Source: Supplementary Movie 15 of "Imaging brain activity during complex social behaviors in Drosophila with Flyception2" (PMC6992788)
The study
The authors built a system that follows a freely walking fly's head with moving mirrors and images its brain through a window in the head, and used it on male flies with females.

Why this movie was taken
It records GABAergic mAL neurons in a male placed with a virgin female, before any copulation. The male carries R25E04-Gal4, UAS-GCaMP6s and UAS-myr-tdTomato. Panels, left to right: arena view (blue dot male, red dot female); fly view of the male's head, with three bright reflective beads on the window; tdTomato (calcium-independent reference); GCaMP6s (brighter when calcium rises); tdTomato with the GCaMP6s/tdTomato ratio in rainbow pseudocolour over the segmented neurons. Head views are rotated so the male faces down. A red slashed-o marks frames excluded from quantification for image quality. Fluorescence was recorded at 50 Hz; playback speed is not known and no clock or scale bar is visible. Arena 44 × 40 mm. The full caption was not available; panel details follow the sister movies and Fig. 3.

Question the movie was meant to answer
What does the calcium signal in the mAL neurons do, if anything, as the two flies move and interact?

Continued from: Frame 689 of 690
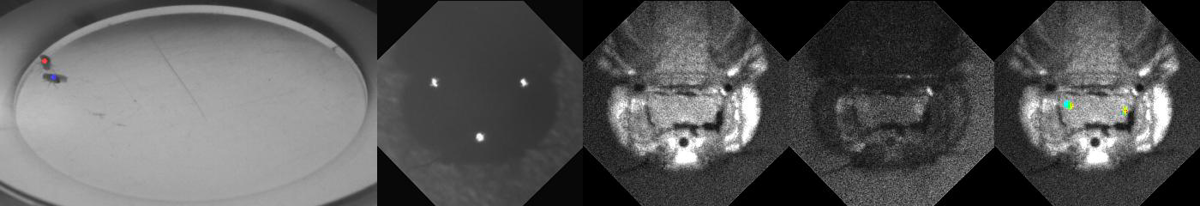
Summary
In other work, foreleg pheromone input activates P1 neurons, which promote courtship, and mAL neurons, which inhibit P1, so a tap can both drive and restrain courtship (PMC4695383). The male first stands far from the female, with low-to-middle mAL ratios (usable almost throughout from frame 3). Before he moves, GCaMP6s brightens slowly over one mAL patch, by about a quarter by 174–185, while tdTomato there and the opposite patch hold nearly steady. He turns from 181–185, walks toward her with repeated course corrections (189–241), probably guided by sight, and reaches her by 249, as that one-sided signal eases. A tap is plausible at 245–251 but not resolved. He probably sings in three bouts of wing extension: 259–269, 289–317, with a blurred wing, and 561–631. Many frames from 273 to 387 are excluded. Ratios are low to middle through the second bout. The patch that rose before the approach climbs again from about 500, is highest around 577–645 and remains above middle at 689, after the wing is folded. The opposite patch drifts up slightly at about 390–500, then falls.

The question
The movie answers this partly. mAL neurons show no clear, sustained calcium rise shared by both hemispheres during turning and approach (185–241), stationary proximity (319–525) or probable song. One hemisphere does change slowly: GCaMP6s rises over one patch at about 87–185, before any contact, eases as he walks to her, and rises again at about 500–645. Weak tdTomato at the patch edge and general brightening shape the overlay, but they do not explain all of this, because GCaMP6s brightens locally more than tdTomato or the tissue between the patches. These rises do not line up simply with distance, contact or wing extension. Contact remains unresolved: no foreleg tap is confirmed, 249 and most frames at 273–349 are excluded, and brief transients could be missed. This is not evidence that mAL is silent.

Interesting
First, the male approaches through turning bouts separated by straighter walking (185–241). He may correct his heading whenever the female drifts off his line of sight. I am fairly sure of the bouts, less of the cause; compare turn timing with her bearing in light and darkness.

Second, he probably sings without a shared mAL rise (289–317), and later while one patch is raised (561–631), so the mAL brake may be weak during song or compatible with it. My confidence is moderate for the wing bouts and low for the circuit meaning; record sound with mAL and P1 calcium, and silence mAL.

Third, one hemisphere brightens slowly, once before he walks (87–185) and again beside her (500–645). It might reflect internal state, sight or smell of her, or later the touch of a leg that reaches him (517–559), while the other side's active branches may be out of focus. My confidence is moderate that the change is local and low on its cause; repeat the recording in isolated males and with a calcium-insensitive green protein, and touch each foreleg separately with female pheromone.

